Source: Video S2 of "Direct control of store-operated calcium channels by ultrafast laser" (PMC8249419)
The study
The authors briefly scan a low-power femtosecond laser over a tiny spot on a cell, a procedure they call femtoSOC, and test whether and how this affects calcium entry without any introduced light-sensitive gene. They work in cultured cells, brain slices and living mice.

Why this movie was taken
It is the test in an intact living brain. An anaesthetised 6- to 9-week-old C57BL/6 mouse had the calcium dye Cal-520/AM (brighter when calcium rises; shown in grey) injected into the cortex and was imaged by two-photon microscopy at about 175 µm depth. One neuron was targeted twice, each time by a single 0.5 s frame at 700 nm over about 2 × 2 µm; the matching figure gives 12 s and 172 s, though the paper does not say it is this same recording. A frame of only the small scanned region may appear at these times. The yellow arrow presumably marks the target. Single panel; the clock, read as min:s, runs from 00:00 to 05:29. Scale bar 10 µm.

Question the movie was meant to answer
Does the calcium signal change in the targeted neuron or in other cells in view after each laser scan, and if so when and where?

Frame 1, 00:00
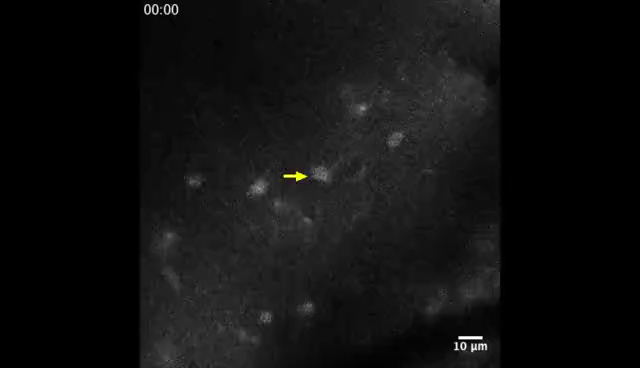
The cells here belong to living mouse cortex, where at about 175 µm depth, probably upper layer 2/3, neuron cell bodies sit in a mesh of axons, dendrites and glial processes. A resting neuron holds cytosolic calcium near 100 nM, roughly ten-thousandfold below the fluid outside, because pumps in the plasma membrane and endoplasmic reticulum (ER) keep clearing it. Calcium can rise through voltage-gated channels during spikes, through glutamate receptors, by release from the ER, or through store-operated channels (STIM sensors in the ER opening Orai pores), the route that the name femtoSOC suggests. The experiment asks whether a brief infrared scan of a tiny spot can open such a path in one cell, and whether neighbours respond.

Before any scan, the arrowed cell appears to be at baseline: its compact soma, about 8 µm across in this plane, glows only modestly and sends a faint process into the neuropil. A handful of scattered somata glow at similar levels, one nearby somewhat brighter, so the target does not stand out. Cal-520 brightness also depends on dye loading and focus, and AM dyes enter astrocytes too, so only each cell's change over time will be informative.

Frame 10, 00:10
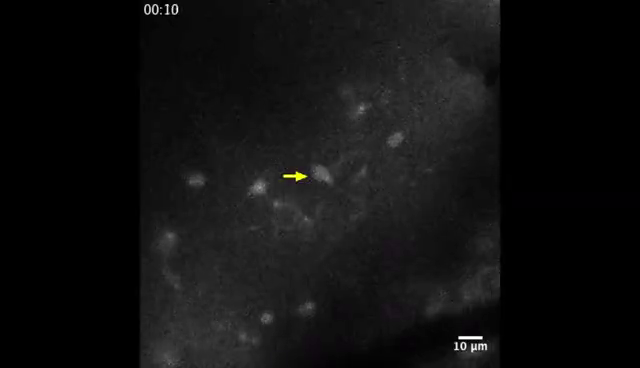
The cells are still essentially at rest: over these ten seconds no soma flares and fades, and no wave of calcium crosses the neuropil. In other work, layer 2/3 neurons fire sparsely, especially under anaesthesia, so quiet somata are expected. At roughly one image per second, though, the small, brief calcium rise from a single spike could be missed.

The arrowed neuron keeps its calcium signal steady, its brightness varying by only about 3%. Its soma looks smoother and more elongated from about 5 s, before any scan frame has appeared, so this is not a laser response. The tissue shows almost no sideways movement, so a slight change in depth or the clearing of early image blockiness is a likelier cause than calcium. A real response must therefore show as a change in brightness, not just in outline.

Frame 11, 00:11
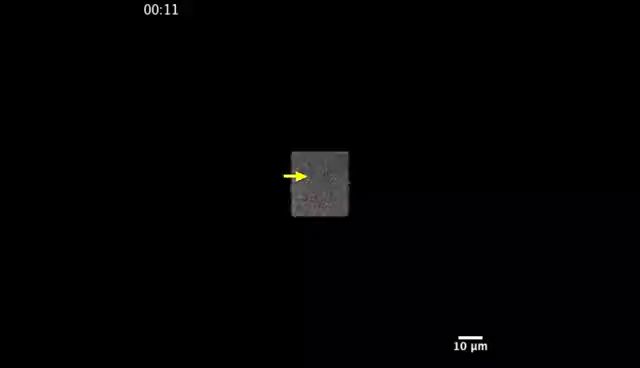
The arrowed neuron is now probably receiving its first femtosecond scan: at 11 s, close to the reported 12 s, the tissue view gives way to a single small scanned patch. The other cells have not gone silent; they are simply not being imaged. The patch is nearly uniform, with no soma outline, as expected if it is an enlarged view of about 2 × 2 µm inside the cell. By the scale bar it would span over 20 µm, so it is probably not drawn to scale. Its grey level cannot be read as calcium, because excitation differs here.

Multiphoton absorption is confined to the focus, so any direct effect should begin in a tiny volume of this one cell. There, light could activate STIM and Orai, generate reactive oxygen species, release ER calcium, or briefly damage the membrane. This frame cannot separate these; the next full views will show whether calcium rises.

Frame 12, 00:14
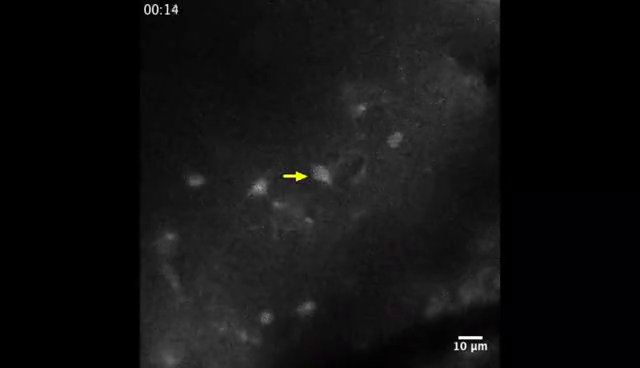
About three seconds after the scan, the targeted neuron has not mounted a large calcium response. With the full tissue view back, its soma glows moderately and fairly evenly and remains dimmer than the bright neighbour beside it, much as before the scan. A small rise cannot be excluded, given the drift in its appearance before the scan. The other somata also show no flare, and no wave spreads through the neuropil.

The cell keeps its tapered soma and process, without swelling, blebs or dye loss, which argues against gross rupture, though a small resealing tear could escape notice. A large membrane tear or a strong burst of spikes would usually flood the soma with calcium within a second or so, so the quiet start weakens those explanations. Store-operated entry is typically slower, because STIM must cluster and gather Orai at ER–plasma membrane contacts over seconds to tens of seconds. A delayed rise therefore remains possible.

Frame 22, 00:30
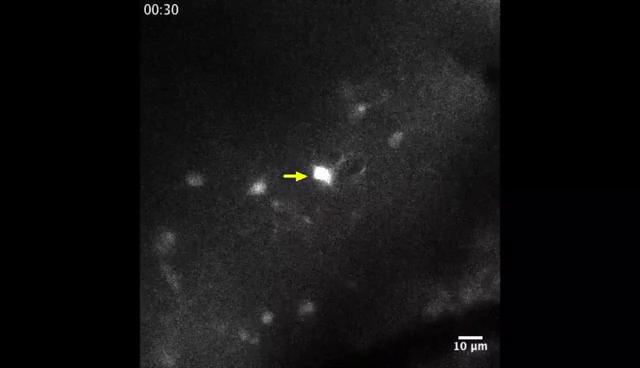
The targeted neuron now mounts a large, delayed calcium rise. Its soma stays near baseline to about 21 s, begins to brighten by 23 s, outshines its brighter neighbour at 24 s and is largely saturated by 28-30 s, so the true peak is hidden. The response thus starts roughly 12 s after the scan and builds over several seconds. A single spike would raise calcium within milliseconds and fade in about a second, so this climb needs sustained influx or release. The lag fits STIM gathering Orai at ER contacts, since Orai channels open over seconds to tens of seconds after store depletion (PMC10758431), but ER release, sustained firing or slow membrane leak could also produce it.

A fine process beside the soma also becomes visible, probably a dendrite sharing the rise, although a small focus shift could contribute.

The bright neighbour, about 27 µm away, brightens modestly at the same time, by roughly half from 28 s, while the tissue around it hardly changes. Glow from the target is therefore an unlikely cause, and a small calcium rise of its own is plausible, whether linked or coincidental. No other soma shows a comparable rise and no wave crosses the neuropil, so a shared focus or gain change cannot explain the target's response.

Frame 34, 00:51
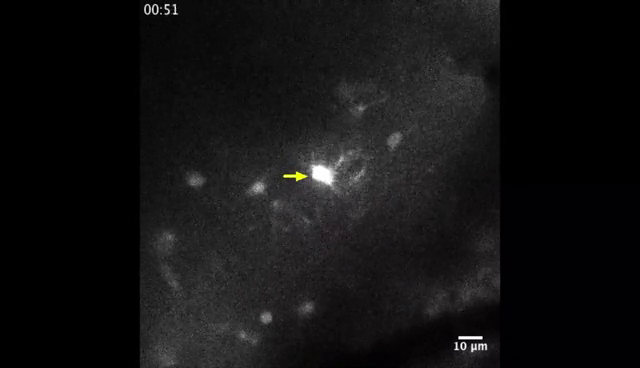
The targeted cell holds its calcium high: its soma stays saturated from 30 to 51 s, so any further climb or partial fall there is hidden. Pumps would normally clear a brief load within seconds, so entry or release is probably continuing, or clearance is impaired. Sustained store-operated entry fits, but so does a persistent membrane leak. The soma shows no obvious rounding, blebbing or dye loss.

The signal becomes clearer in fine processes. Short extensions radiate around the soma by 42–44 s, and by 48–51 s a thin, partial rim brightens around a dark oval beside it, perhaps a capillary or an unstained cell body. This probably reflects calcium spreading through the cell's own branches, though out-of-focus glow, drift or nearby neuropil may contribute. The process I called a dendrite could instead be an astrocyte branch, because bushy processes and a perivascular rim would suit that cell type; the frames cannot settle this.

The bright neighbour's modest rise proves transient: it is greatest around 32 s and is back near its earlier level by about 44 s, while the target stays high. The other somata show no rise, so the strong, lasting response remains confined to the target.

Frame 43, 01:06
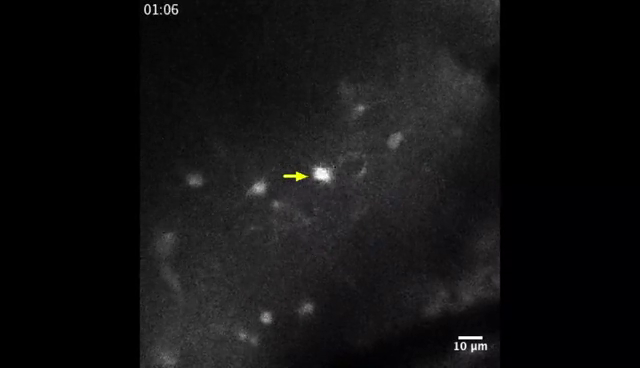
The targeted cell is now beginning to recover: calcium removal outpaces entry or release. Its process stays bright to about 56 s and joins the rim around the dark oval, then dims by 60 s and is faint at 66 s. The soma declines over the same period: its saturated core is largest near 50 s, has shrunk by about a third at 60 s and by more than half at 64 s, and has almost gone at 66 s, though the cell is still well above its pre-scan level. Thin branches can clear calcium faster because they have more membrane pumps per volume, but clipping hides the start of the soma's fall, so this movie cannot show that the branches lead.

Pumps in the plasma membrane and ER probably do this work as the calcium source weakens, whether Orai pores close, ER release ends or a tear reseals. This argues against a lasting, unrepaired leak. Neighbouring somata do not dim, so a general focus shift or bleaching is unlikely, though dye loss from this cell cannot be excluded. The process running into the rim makes an astrocyte contacting a capillary more plausible, but does not prove it.

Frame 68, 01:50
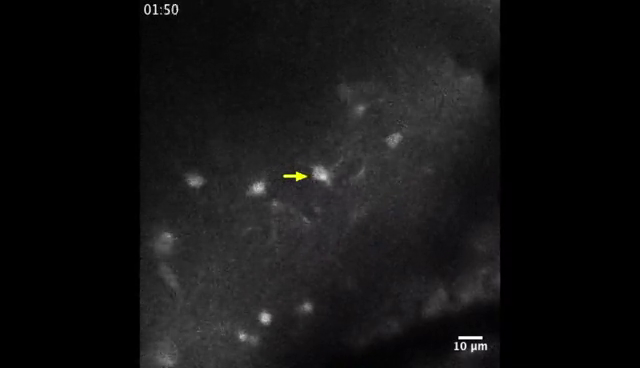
The targeted cell completes most of its recovery quickly, then settles: its soma is out of saturation by about 70 s, reaches a plateau by about 73 s and changes little from there to 110 s. It now roughly matches its bright neighbour, though it was dimmer than that cell before the scan, so some calcium may still be elevated. A fast fall followed by a plateau would fit pumps removing the main load while a small influx, or slow calcium return from mitochondria, holds the level up. A focus shift could also explain the residual brightness.

A slow change in depth is probable: the rim around the dark oval shrinks to a fragment while a curved process beside the soma sharpens by 110 s. A distant round soma, over 60 µm away, and the small cells beside it brighten gradually together, the round one to more than twice its starting level since the movie began. Such a smooth, shared climb suits drift into focus better than calcium signalling, though it cannot exclude it. No soma flares, so there is still no sign of delayed spread from the target.

The target keeps its dye and tapered shape, which makes major dye loss or lysis unlikely as the cause of the decline and favours a largely reversible response.

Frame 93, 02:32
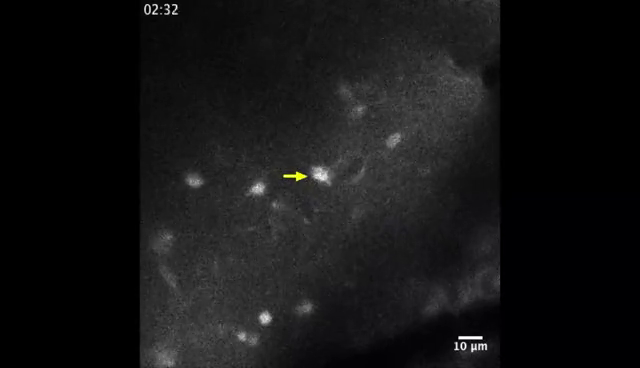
The targeted cell sits on a plateau above its pre-scan state but does not hold quite still. Its soma brightens by about a quarter at 112–116 s and settles back within a few seconds, then stays close to its bright neighbour until a second step of similar size at 151–152 s. The neighbour does not change at either moment, so small calcium rises in the target are plausible, although a local focus change remains possible. Neither can be a response to the second scan, reported for 172 s, which has not appeared. The plateau probably means clearance balances a small residual influx, though drift could also raise the apparent baseline. The second response should be judged against both this level and these fluctuations.

The rim around the dark oval comes and goes, and is fairly clear at 146 s without a soma flare. Focus and resting dye therefore probably contribute to it, which weakens my earlier reading of it as calcium spreading from the target.

No other soma flares. The distant round soma and the small cells beside it keep brightening slowly together, as expected from drift, so nearly 140 seconds after the first scan there is no clear sign of delayed recruitment.

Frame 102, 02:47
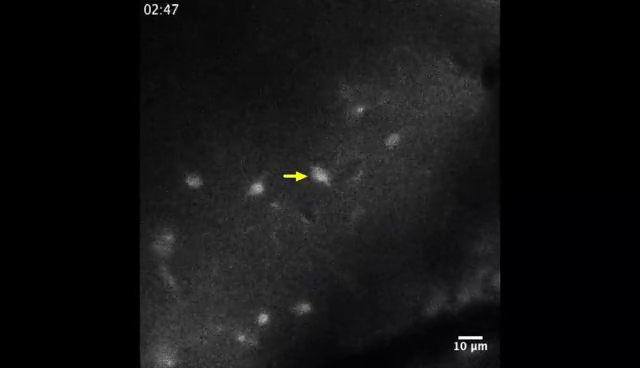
The targeted cell stays modestly above its plateau for most of this interval, and the second scan has not yet appeared. The fuller glow noted at 152 s was not a one-frame flicker: the soma remains roughly 30% brighter than its plateau to about 162 s and is falling by 165 s, while its bright neighbour hardly changes. That favours a small spontaneous or residual calcium rise in this cell, although a better-centred slice of it could look similar.

At 166 s the target dims abruptly and its tapered end looks sharper. A distant round soma dims and becomes smaller at the same time, other somata dim to differing degrees, and the whole field loses about a tenth of its brightness. Simultaneous calcium clearance in unconnected cells is less likely than a small shift of the tissue through the focal plane, perhaps with a drop in excitation or detection, so this step should not be read as a final phase of recovery.

The target is again close to its bright neighbour, with an intact soma and retained dye more than 150 seconds after the first scan. It therefore enters the second test structurally sound, but its starting brightness is uncertain by at least the size of this shift.

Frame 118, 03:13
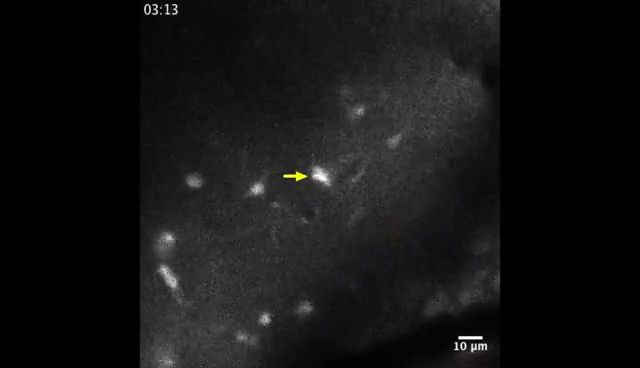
The targeted cell is mounting a second calcium rise, again delayed and gradual. Its soma stays near its starting level from 172 to 176 s, begins to rise by 179 s, outshines its bright neighbour around 180–182 s, and climbs until its core is near saturation at 193 s. If the second scan came at the reported 172 s, the lag is about 7 s, somewhat shorter than the first. I see no scan view here, but the views are 1–3 s apart, so a half-second frame could have been dropped. The early part of this climb is no larger than the cell's small rises before the scan; only its steady continuation makes a chance event less likely. It still fits slow store-operated entry, but not uniquely. The climb is gentler than the first, perhaps from partly depleted stores or altered scan placement.

Between 192 and 193 s, an elongated cell or process about 75 µm away brightens abruptly, roughly threefold, and the upper part of the round soma beside it about doubles. Other somata, both near the target and distant, stay steady, so neither a spreading wave nor a shared focus shift explains this. A real calcium rise in that pair is likely, and independent spontaneous activity is its simplest cause.

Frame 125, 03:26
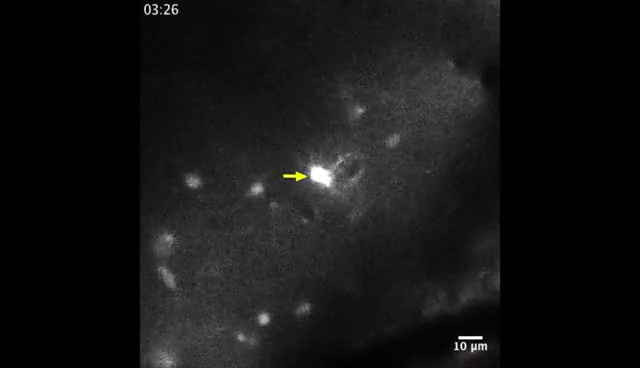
The targeted cell drives its second response to full strength, and the calcium signal then extends into its processes. Its soma is still only partly saturated at 196 s, then jumps to being largely saturated by 200 s, about 28 s after the reported scan, compared with about 18 s in the first response. The second rise thus has a long, shallow foot of nearly 20 s followed by a steep step about as fast as the first rise. Such a foot and step would suit a slow trigger that reaches a threshold, for example regenerative ER release or cooperative Orai opening, though clipping hides whether the peak is smaller.

From 200 s short extensions radiate from the soma, and by 204–206 s a process joining it to the rim around the dark oval brightens sharply. Soma first, then processes and rim, repeats the earlier order, so part of the rim probably belongs to this cell or touches it. Diffusion or regenerative ER release could carry the signal outward. The pattern strengthens the astrocyte-endfoot possibility, despite the neuron label, without proving it.

The distant elongated cell and the round soma beside it stay bright to about 201 s and then fade substantially by 206 s. The somata nearer the target remain steady, so recruitment still looks absent.

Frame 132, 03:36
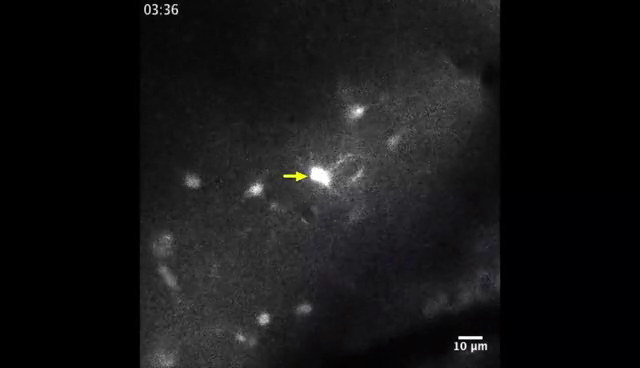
A second cell now joins in: about 30 µm from the target, a soma that was dim and diffuse until 209 s more than doubles its signal at 210 s, shows a thin process, and is still bright at 216 s. A soma at a similar distance on the same side barely changes, so a general focus or gain shift is unlikely, though a local shift may sharpen this cell. It is probably a real calcium rise, and my view that recruitment looked absent now needs qualifying. The bright neighbour on the target's other side also begins to brighten, gradually from about 210 s and more clearly at 216 s.

These rises come about 40 s after the reported second scan, while the target remains saturated. ATP or glutamate released by the target, or gap-junction signalling if the cells are astrocytes, could link them, but spontaneous activity remains possible. No travelling front is visible between them.

The target's calcium stays high, so entry or release probably continues. The process toward the rim weakens after about 210 s while the rim's far side stands out from 207–212 s, consistent with outward spread, though drift also alters these thin structures.

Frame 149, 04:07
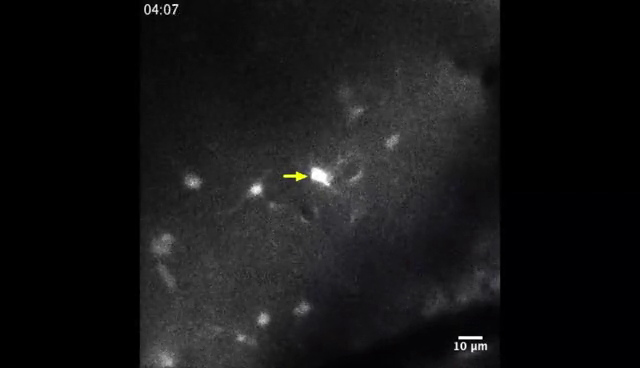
The target cell sustains its second calcium load while beginning to clear it. Its soma is still largely saturated at 247 s, 75 s after the reported scan, but the glow around it shrinks from about 228 s and one flank falls below saturation by 247 s. The first response had left saturation about 60 s after its scan, so this one lasts longer, perhaps because influx persists or clearance is slower.

Two more cells near the target now show their own rises. The bright neighbour, about 27 µm away, peaks at 220 s and then settles about 40% above its earlier level, still there at 247 s. The soma that had barely changed, about 20 µm from the second cell, rises by 220–221 s, peaks near 227 s and is back near its baseline by about 245 s, while the second cell fades by 223–228 s. The tissue around these somata changes far less, so focus alone is an unlikely cause, though drift may add to it: thin processes of the bright neighbour sharpen at 247 s.

Three staggered rises within about 35 µm of the target make delayed signalling by ATP, glutamate or gap junctions more plausible. They do not follow a clear order of distance and no front is visible, so spontaneous activity remains possible: in anaesthetised rat cortex, astrocytes produce spontaneous calcium spikes averaging about 25 s and plateaus averaging about 160 s (PMC387267).

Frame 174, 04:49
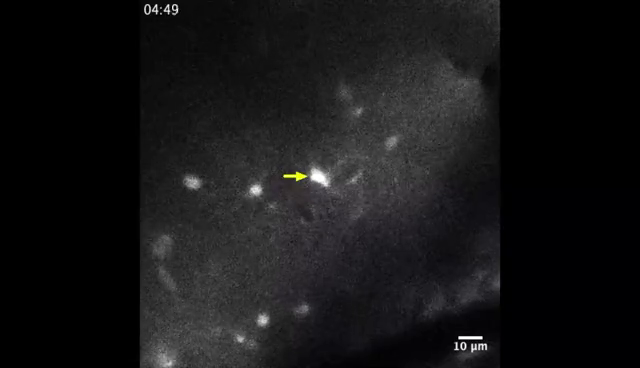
The targeted cell keeps its second calcium load high and clears it only slowly. Much of its soma remains saturated to 283 s, and at 289 s a smaller saturated core persists while the upper part has dimmed. That is about 117 s after the reported second scan, whereas the first response had left saturation about 60 s after its scan. Entry or release is therefore probably continuing, through Orai pores that stay open or a small leak, or pumps and mitochondria are coping less well after two loads. A higher starting level and clipping could exaggerate the difference. The soma stays compact, without obvious blebbing or dye loss, so gross lysis remains unlikely.

The rim around the dark oval persists only as weak fragments, so the calcium signal outlasts it in the soma.

The bright neighbour also stays raised, about 40% above its level before 210 s, so its change is a lasting one. The last soma to rise shows a second, weaker rise around 254–265 s and then falls back, while the cell that rose first stays near baseline. The nearby cells thus behave differently from one another while the target remains high. That fits each cell's own activity, or a weak and uneven influence from the target, better than one shared signal.

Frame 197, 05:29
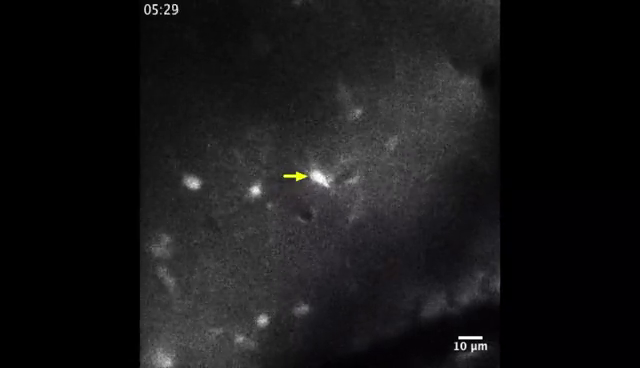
The targeted cell is still carrying much of its second calcium load when the movie ends, about 157 s after the reported scan. Its soma keeps a saturated core until 327 s and drops mostly just below saturation only at 329 s, still brighter than its bright neighbour. The core enlarges again at 296 s, so the dimming I read as clearance at 289 s was probably partly focus. The final dip is also ambiguous, because two other somata dim at the same time.

By the same time after the first scan, this cell had long left saturation for a plateau. Calcium entry or release therefore probably persists, or the pumps and mitochondria are lagging; a slowly resealing leak would look similar. The tapered soma and retained dye still argue against lysis.

No other cell flares here. The bright neighbour slips to about a fifth above its earlier level near 300–310 s and partly brightens again by 324 s. Overall, the target followed both scan times with delayed, lasting rises, while nearby cells rose later and more weakly, one of them for over 100 s, with no proven link to the target. Brightness alone cannot show that store-operated channels are the route.

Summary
Neurons and glia keep cytosolic calcium low by pumping it out or into the ER, so a lasting rise means that entry or release is outpacing removal. The arrowed cell rested until a scan view appeared at 11 s and stayed near baseline to about 21 s. It then brightened from 23–24 s and was largely saturated by 28–30 s. Its fine processes were brightest around 48–56 s and dimmed as the soma's saturated core shrank from about 50 s. The soma left saturation by about 70 s and settled on a plateau somewhat above its starting level, with small unprompted rises at 112–116 s and 151–162 s; focus drift blurs the comparison. After the second reported scan (172 s), it rose slowly from about 179 s, jumped to near-full saturation between 196 and 200 s, and lit its processes by 204–206 s. It kept a saturated core to 327 s and was still bright at 329 s. The slow onset fits STIM–Orai store-operated entry, which opens over seconds to tens of seconds (PMC10758431), but also ER release, sustained firing or a slow leak. Retained dye and a compact soma argue against gross lysis.

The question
Yes for the target: its calcium signal rises after both reported scan times, starting in the soma about 12 s after the first and 7 s after the second. The views at 19–30 s and 174–200 s show the onsets; those at 206 and 329 s show the spread into processes and the persistence. Timing is firmer for the first response, because no second scan view appears in this version of the movie. Other cells do change, but less. The bright neighbour about 27 µm away rises by half at 28–35 s and recovers, then rises again from about 210 s, peaks at 220 s and stays raised to the end. Two somata about 30–35 µm away rise at 210–216 s and 220–230 s, the latter again weakly near 257 s. An elongated cell and a round soma about 70 µm away rise around 193–201 s. None can be tied to a scan. A distant round soma and small cells beside it brighten gradually, probably from drift. The movie therefore answers clearly for the target and only partly for neighbours. Without a sham scan or channel block, it cannot prove cause or mechanism.

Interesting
1. The second response starts with a long, shallow foot and lasts longer: over 150 s, against about 60 s. Entry may persist, or pumps and mitochondria may be overtaxed. I am fairly sure of the duration, less of the cause. Repeated scans at varied intervals, with a lower-affinity dye to avoid clipping, Orai block and a membrane-leak dye, would separate these.

2. The target's process appears to join a rim around a dark oval, which brightens after the soma in both responses. The cell could be an astrocyte with a capillary endfoot, though a neuron remains possible and drift contributes. My confidence is low to moderate. Sulforhodamine 101 and a vascular dye would identify both structures; vessel diameter would show whether the calcium rise matters for blood flow.

3. Three cells within about 35 µm rise in turn, about 40–55 s after the second reported scan, and one stays raised for over 100 s. ATP, glutamate or gap junctions could link them to the target. Yet they follow no clear order of distance, and spontaneous astrocyte events in anaesthetised rat cortex last about 25 s as spikes or 160 s as plateaus (PMC387267), so chance is equally plausible. In the study's slice movie, too, a second cell lights up well after the target without a scan view of its own. Repeated trials with sham scans, then receptor or gap-junction blockers, would test this.

